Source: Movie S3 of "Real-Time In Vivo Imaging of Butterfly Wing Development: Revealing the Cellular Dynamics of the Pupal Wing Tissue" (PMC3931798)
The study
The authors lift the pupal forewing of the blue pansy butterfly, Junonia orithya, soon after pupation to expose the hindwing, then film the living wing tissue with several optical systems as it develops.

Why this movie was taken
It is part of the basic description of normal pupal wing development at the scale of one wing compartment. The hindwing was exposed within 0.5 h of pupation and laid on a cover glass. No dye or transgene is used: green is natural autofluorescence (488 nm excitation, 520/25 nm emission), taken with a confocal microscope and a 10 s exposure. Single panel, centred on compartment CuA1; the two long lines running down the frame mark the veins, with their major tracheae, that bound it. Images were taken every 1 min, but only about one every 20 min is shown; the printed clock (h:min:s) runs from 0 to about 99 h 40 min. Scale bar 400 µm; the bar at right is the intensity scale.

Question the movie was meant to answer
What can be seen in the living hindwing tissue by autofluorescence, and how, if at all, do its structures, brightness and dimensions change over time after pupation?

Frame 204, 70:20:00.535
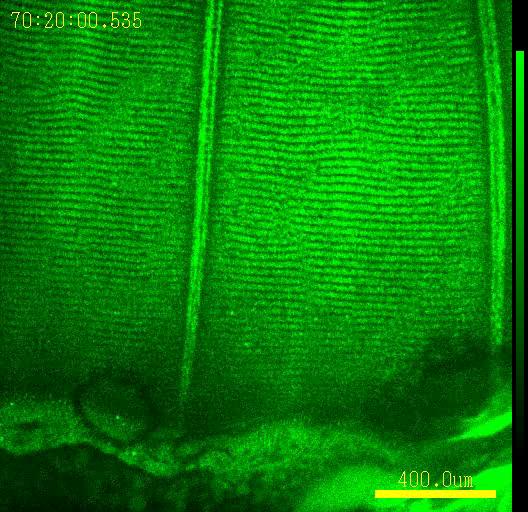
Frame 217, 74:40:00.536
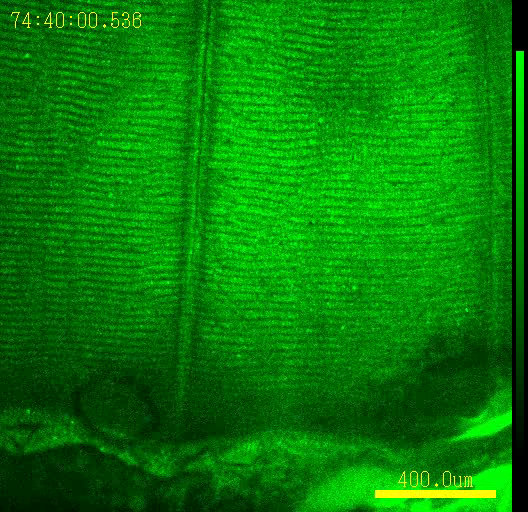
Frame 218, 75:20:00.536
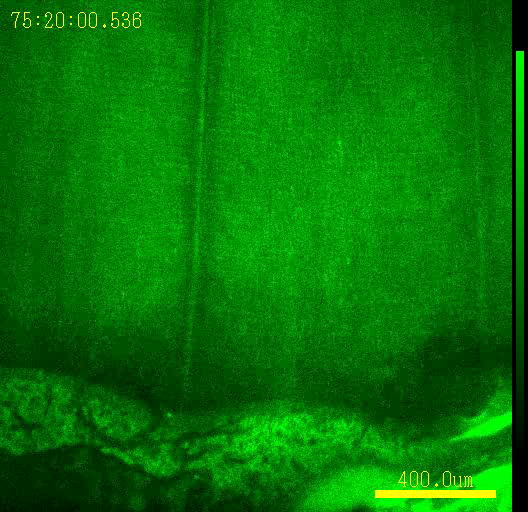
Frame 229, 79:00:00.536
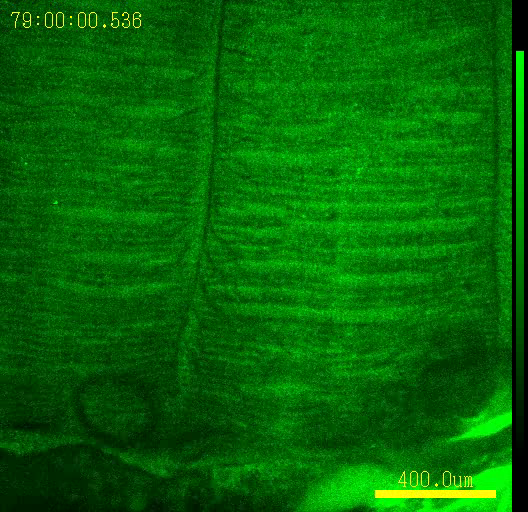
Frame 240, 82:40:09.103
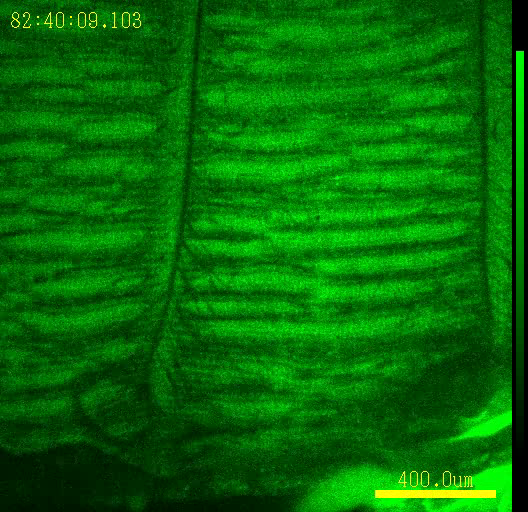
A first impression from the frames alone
One displacement near 75 h coincides with a lasting change of tissue state. Seen: earlier displaced frames return to almost the same picture within 20 minutes. After 75:20 the picture does not. Row contrast stays low, the bright paired lines of both veins do not come back, thin dark vein lines and side branches reappear, brightness drops by about a fifth, and broad folds emerge from about 77 h. Row contrast was already falling at 74:40. Inference: the epithelium may have changed its attachment, for example a final detachment from pupal cuticle, a change in link between the two wing sheets, or new scale or adult cuticle stiffening. A permanent change of sampled depth after slip is the main alternative.

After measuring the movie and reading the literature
A stepwise loss of contrast before wing folding
In one butterfly pupa a twitch near 75 hours was the only one of 14 checked to leave the wing image lastingly poorer in contrast in both compartments seen, but about four fifths of that contrast had already faded over the previous three hours, and the paper already reports folding of the wing at 75 hours.

The deciding test, a z-stack through the wing, does not exist for this recording, and a blur test went against the simplest version of my own explanation. The cause is therefore open.

About three days after pupation the hindwing carries neat rows of scale cells and is still twitching. The first reader proposed that one twitch near 75 h left the tissue in a new state, perhaps newly attached or detached, and that folds followed.

A lasting step is there. Of 14 displaced frames, only frame 218 (75:20) left row power more than halved in both compartments, and only it dimmed CuA1 lastingly, by 17%. The paired vein lines do not return, dark side branches appear, and folds grow from about 77 h.

But it is not the whole change. Between 72 h and 74:40 CuA1 had already lost 77% of the row power it would lose, or 83% with noise removed; the left compartment had lost about 55%. A little over half of vein contrast had gone too. Another shift at 74:00 brightened CuA1 by 8%. The left compartment did not dim at 75 h but at frame 222. Some earlier pulses also left changes, such as +37% and +70% in row power across frame 196. The rows themselves survive, matching within two pixels.

The cuticle stays fixed in brightness and lateral position, so lateral slip and laser changes are out. I favour, at about even odds, an expanding wing changing depth or tilt against one fixed optical section, in pulse-driven steps, then buckling. Reappearing tracheal structures fit; the group reports contraction-related focus trouble in another species. Against it, row contrast fell selectively while finer detail did not, unlike synthetic blur. That leaves room for a true change of scales or cuticle. Attachment was never measured.

Repetition is untestable in autofluorescence. S1, S2 and S6 show no step at 75 h, but a synthetic one was reliably found only when strong, and never in S2. S4 and S5 end too early.

The paper already states that contraction and folding took place at 75 h, suggesting growth, and its Fig. 8f plots the fall in autofluorescence from this movie. What remains new is small and from one pupa: contrast falls from 72 h, one pulse makes an outsized step, and two compartments dim at different pulses. The drop in Fig. 8f should not be read as pure developmental fluorescence until depth is measured.

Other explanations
1. Real optical change of scales or cuticle at constant depth. For: row loss is band-selective, not blur-like; Fig. 8f is a smooth developmental curve outside the steps. Against: abrupt steps at displacements, CuA1 and left compartment dimming at different pulses, an 8% rise at 74:00. About 0.27.
2. Discrete change of attachment near 75 h (final apolysis, altered dorsal-ventral link). For: 1 of 14 displaced frames with lasting row loss in both compartments; folds within two hours. Against: most loss is earlier, no simultaneous dimming; related papers place apolysis at the earlier peripheral shrinkage. No test of attachment exists in the data. About 0.13.
3. Purely instrumental axial focus slip. Lateral slip and laser change are excluded, axial slip is not; left and right would then be expected to dim together. About 0.05.
4. Photodamage from a 10 s exposure each minute. No unilluminated control. About 0.05.

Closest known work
Nearest: PMC3931798 (opened), the source paper: folding and contraction at 75 h stated, intensity fall plotted. Left as new: only the time course, i.e. contrast falling from 72 h, one outsized step, and dimming at different pulses in two compartments of one pupa.
PMC8320941 (opened, passages): Zizeeria maha, contractions 14-71 h, focus hard to maintain, apolysis tied to earlier dorsal shrinkage; no such step in the passages read.
PMC6237780 (opened, passages): twelve species, contractions end at the close of stage two, tracheae then look loosened, epithelia fully overlap; bright field, no such step in the passages read.
PMC4445562 (opened, passages): calcium waves in J. orithya; no 75 h event in the passages read.
PMC13255644 (abstract only): cuticle-epidermis gap at 6-12 h, another stage.

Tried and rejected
Single event accounting for the whole change: rejected, 77-83% of CuA1 row power was lost earlier. My own first reading that the left compartment escaped the step: withdrawn for rows (-65%), kept for brightness (+1.3%). Simple Gaussian defocus: not supported. Lateral slip and laser change: rejected. Loss of the rows: rejected. Skip correlation as a sign of irreversibility: 0.55 at frame 218 is within the earlier 0.45-0.81, so it does not discriminate. Search for steps in S1, S2, S6: lowest similarity at 53-54 h, 84 and 60 h, and 55-60 h, limited by the control in a check. S2 develops dark spots and shows no later colour pattern, so may be unhealthy. Searches in checks found no closer paper.

